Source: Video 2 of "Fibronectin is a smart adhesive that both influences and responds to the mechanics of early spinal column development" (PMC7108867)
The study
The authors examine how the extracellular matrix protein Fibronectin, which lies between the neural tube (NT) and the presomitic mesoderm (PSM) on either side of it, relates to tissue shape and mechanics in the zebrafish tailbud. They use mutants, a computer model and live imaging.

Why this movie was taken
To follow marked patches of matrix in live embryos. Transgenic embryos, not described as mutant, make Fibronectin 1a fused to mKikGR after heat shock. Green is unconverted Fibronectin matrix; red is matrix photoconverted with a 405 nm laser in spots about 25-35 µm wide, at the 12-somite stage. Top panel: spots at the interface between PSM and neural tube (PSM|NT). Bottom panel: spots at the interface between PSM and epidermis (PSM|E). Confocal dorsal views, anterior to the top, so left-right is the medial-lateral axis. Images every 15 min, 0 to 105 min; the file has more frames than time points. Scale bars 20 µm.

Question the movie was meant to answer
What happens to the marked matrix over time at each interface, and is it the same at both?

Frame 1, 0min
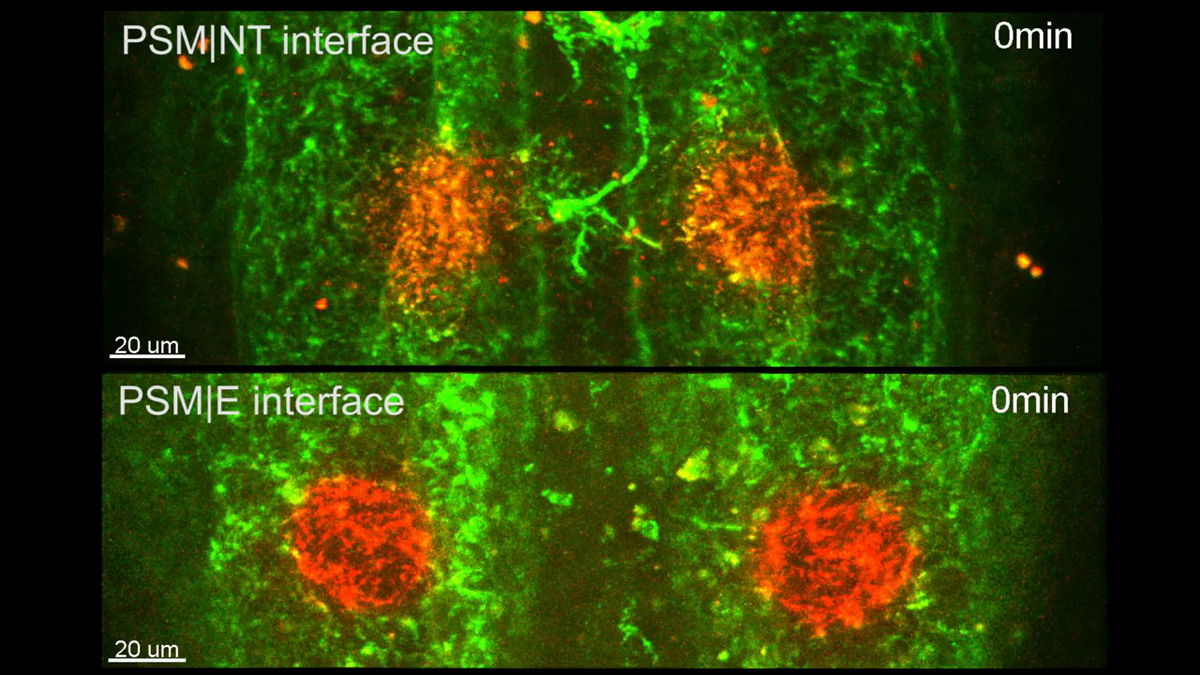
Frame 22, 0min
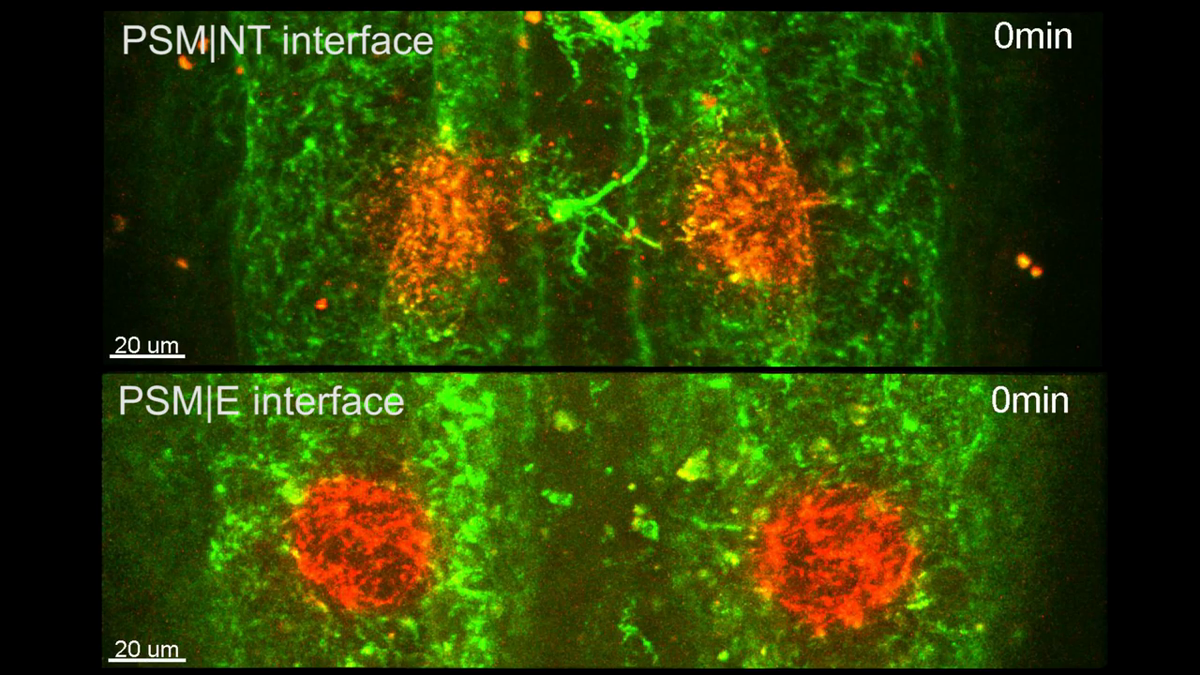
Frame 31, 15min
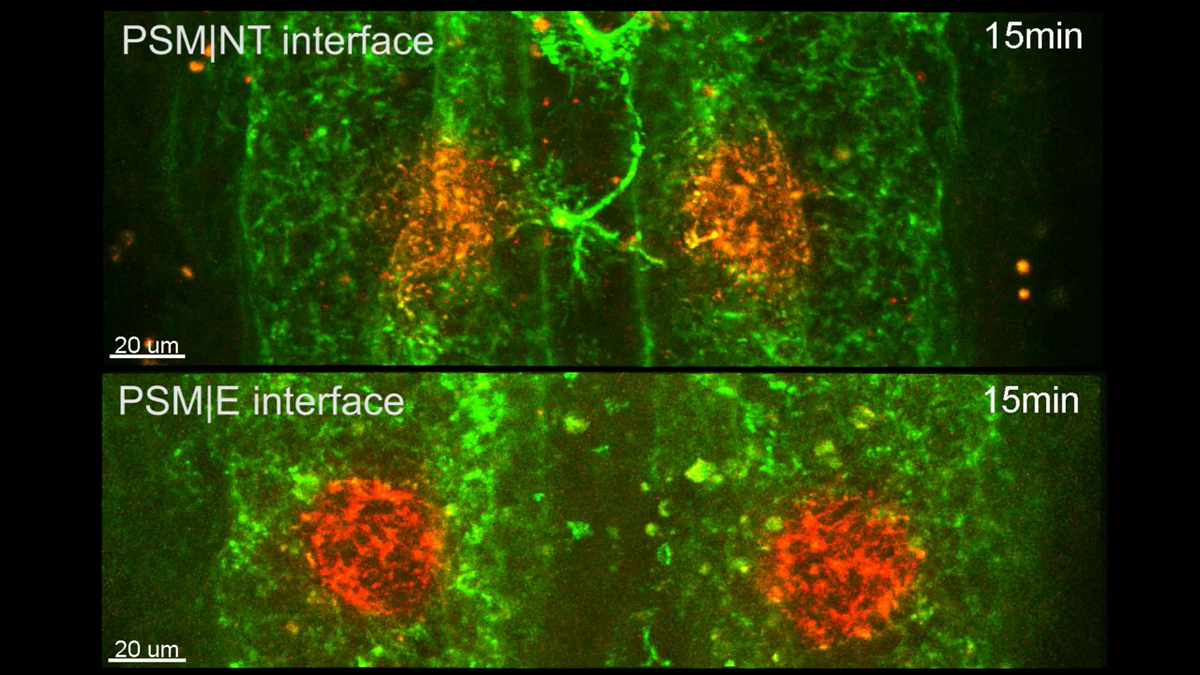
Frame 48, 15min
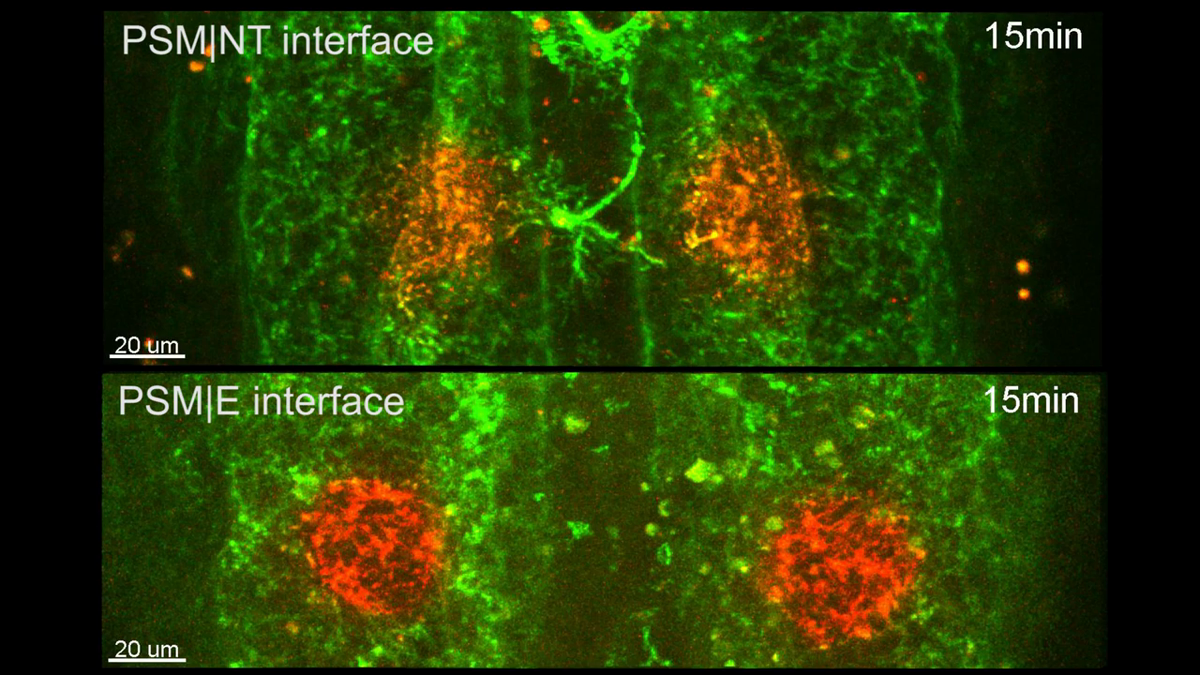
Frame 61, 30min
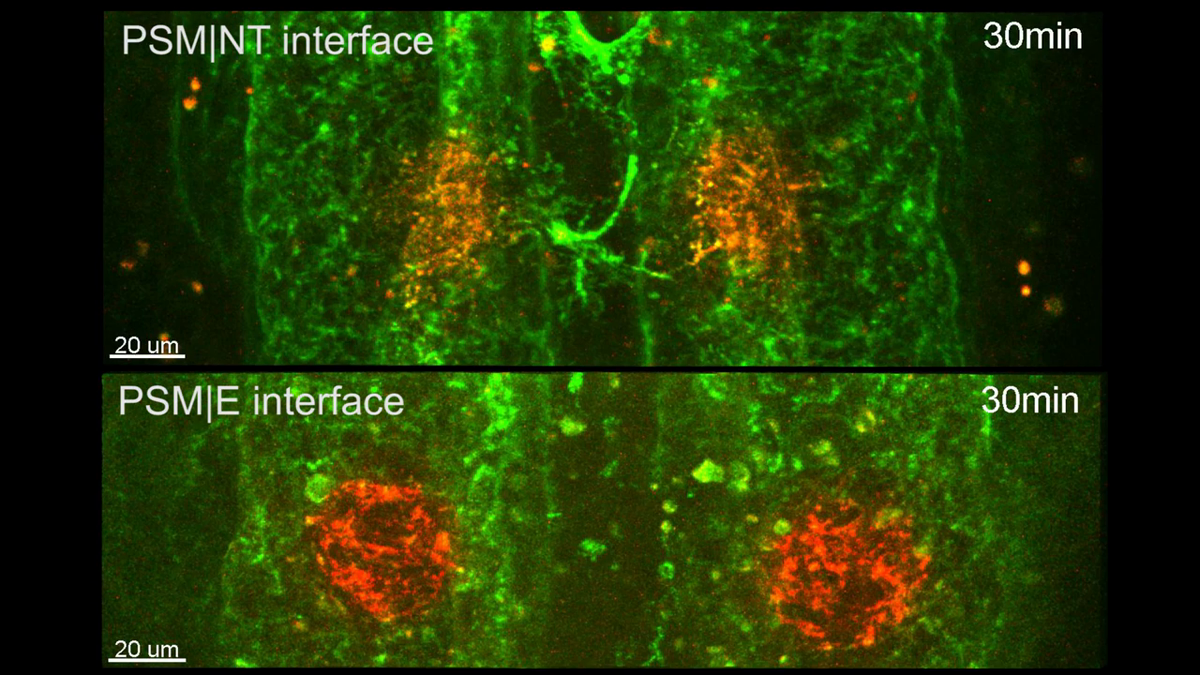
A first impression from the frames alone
A branched midline Fibronectin cable loses its anterior link, sheds branches and kinks. At 0-15 min a thick strand of unconverted Fibronectin curves from an anterior arch of matrix to a node with root-like branches. By 30-45 min its anterior stretch is thin or missing. By 75 min most branches are gone, and by 90 min it has two straight arms meeting at a sharp angle. A spindle-shaped piece then lies beside the vertex, and at 105 min a short bar sits apart from a gently curved strand. This order suggests a structure being stretched, broken and rearranged (inference). It could be a tension-bearing cable, a crease in a matrix sheet, or matrix on a branched cell. The background does not mention it, and focus changes could hide parts of it.

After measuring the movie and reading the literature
A midline Fibronectin strand shifts tailward and folds
In one zebrafish embryo, a branched strand of Fibronectin at the midline bends, loses its front connection and appears to shed a piece while midline matrix moves tailward relative to the matrix on the neighbouring mesoderm; whether that movement causes the bending was not tested.

Untested first: nothing here places the strand in depth, shows whether it is a cell, or measures tension, and there is one strand in one embryo (1 of 2 panels). The cause is inference.

The strand is real. At 0 min a bright, unconverted Fibronectin strand about 2 µm wide curves across the midline and ends in a node with root-like branches. Its anterior link is gone by 45 min, it bends, shows two straight arms at 90 min, and a spindle-shaped piece is separate by 105 min. Branches last longer than the first reader said; the steep loss comes at 90-105 min.

The first reader missed relative motion. In the upper panel, midline windows move 22.7 µm posteriorly in 105 min while PSM matrix moves 17.9 and 22.1 µm anteriorly, 41-45 µm apart. Stage drift cannot do that. The second panel, without a strand, also shows midline moving posteriorly relative to flanks, by about 20-29 µm, so the difference is seen in 2 of 2 panels. The upper midline windows include the strand and I did not mask it. Debris outside the embryo moves posteriorly late at a similar rate to the midline, and the left notochord wall gives only 2.7 µm. Only relative motion is claimed, and not for the notochord itself.

Stretching or folding? Arc over chord rises from 1.03 to 1.42 by 75 min, chord falls from 104 to 94 px, though not steadily, and width stays 7-8 px. A blob in front of the strand closes on its front end. These favour folding. Against it, arc length rises by about 25% by 75 min, so some stretching, and early tension on the anterior link, are not excluded. Notochord narrowing is not the cause.

By eye, Fig. 6B(i) is this embryo at 0 min, yet it lacks the strand and the anterior arch. The strand is outside the planes used there; a ventral position is inferred. Midline brightness falls at 90-105 min while PSM brightness does not, so late losses may be a focus change. The link loss precedes that.

The paper does not mention the strand or a midline slide in the text and figures opened; it quantifies converted spots. Posterior shift of notochord cells relative to somites is published at a later stage (PMC8327291). What is left as new is one strand, followed once. A full stack with a membrane marker in several embryos would settle depth, identity and recurrence.

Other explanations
1. Tension-bearing cable that stretches and breaks (about 20%). For: anterior link lost by 45 min, spindle separates by 90-105 min, arc length up to 25% longer at 75 min. Against: bending rises, width does not thin, chord does not lengthen steadily. Not tested: 15 min sampling misses recoil, and no cut was made.
2. Structure leaves the displayed planes (about 17% as the whole account; probably contributes at 90-105 min). For: Fig. 6B(i) shows that the planes chosen decide whether it is seen; midline-only dimming late. Against: link loss at 30-45 min comes when mean midline signal is 72 and 78, not falling.
3. Matrix on a labelled branched cell (about 10%). For: node, branches, spindle, one embryo. Against: secreted transgene product, and branches merge with a fine network. No cell marker; not excluded.
4. Stage drift or display artefact (below 3%): opposite motion within one image is not drift; held frames accounted for; about 1% of midline pixels saturate.

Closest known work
Nearest, PMC8327291 (passages opened): notochord cells shift posteriorly relative to somites and neural tube. Same direction; differs in stage (28 somites, over 5 h), in labelling cells rather than matrix, and has no strand.
PMC12309693 (passages opened): floor plate and hypochord cells migrate posteriorly on laminin matrix. Same midline place and direction; later stage, no Fibronectin strand.
PMC8863375 (passages opened): notochord separates dorsally from endoderm at 12-15 somites near the fifth somite. Supports a depth-change account; more anterior, no strand.
PMC12633790 (passages opened): suggests shear between PSM and notochord/neural tube and cites Tlili 2019, which I could not find. No strand in passages read.
PMC5773182 (passages opened): abstract reports Fibronectin assembly around the notochord; no strand dynamics in passages read.
PMC5450312: abstract only.
Left as new: one branched Fibronectin strand followed over time. Seven searches (open titles and abstracts) found none; that is weak evidence of absence.

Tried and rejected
- Notochord narrowing as cause of bending: wall peaks 540 and 636 at 0 min, 534 and 634 at 90 min (rows 230-290); rejected.
- Template tracking of the blob jumped off target; replaced by local maxima around seeds picked by eye.
- Notochord walls as a measure of notochord sliding: right-wall windows follow the strand (23.5 µm), left wall gives 2.7 µm with inconsistent sign; no claim made about the notochord.
- Lateral debris as fixed reference: one debris pair went from about (1035,272) at 45 min to (1046,316) at 105 min, +44 px, against +35 px for midline windows over the same steps. Late in the movie debris and midline move alike, so absolute direction is unsafe.
- Other readings that do not fit a simple two-way slide: right embryo edge +9.7 µm, left edge -4.3 µm, right notochord-neural strip +4.0 µm, left -11.2 µm; the left midline strip fell to +1 and -2 px in the last two steps.
- In the second panel the flanks do not move consistently anteriorly (-6.9 and +2.1 µm); only the difference from midline repeats.
- Numerical registration to Fig. 6B(i): figures are not in the sandbox; match is by eye.
- Not run: flow with the strand masked out, and a shuffled-frame control for the flow measure.

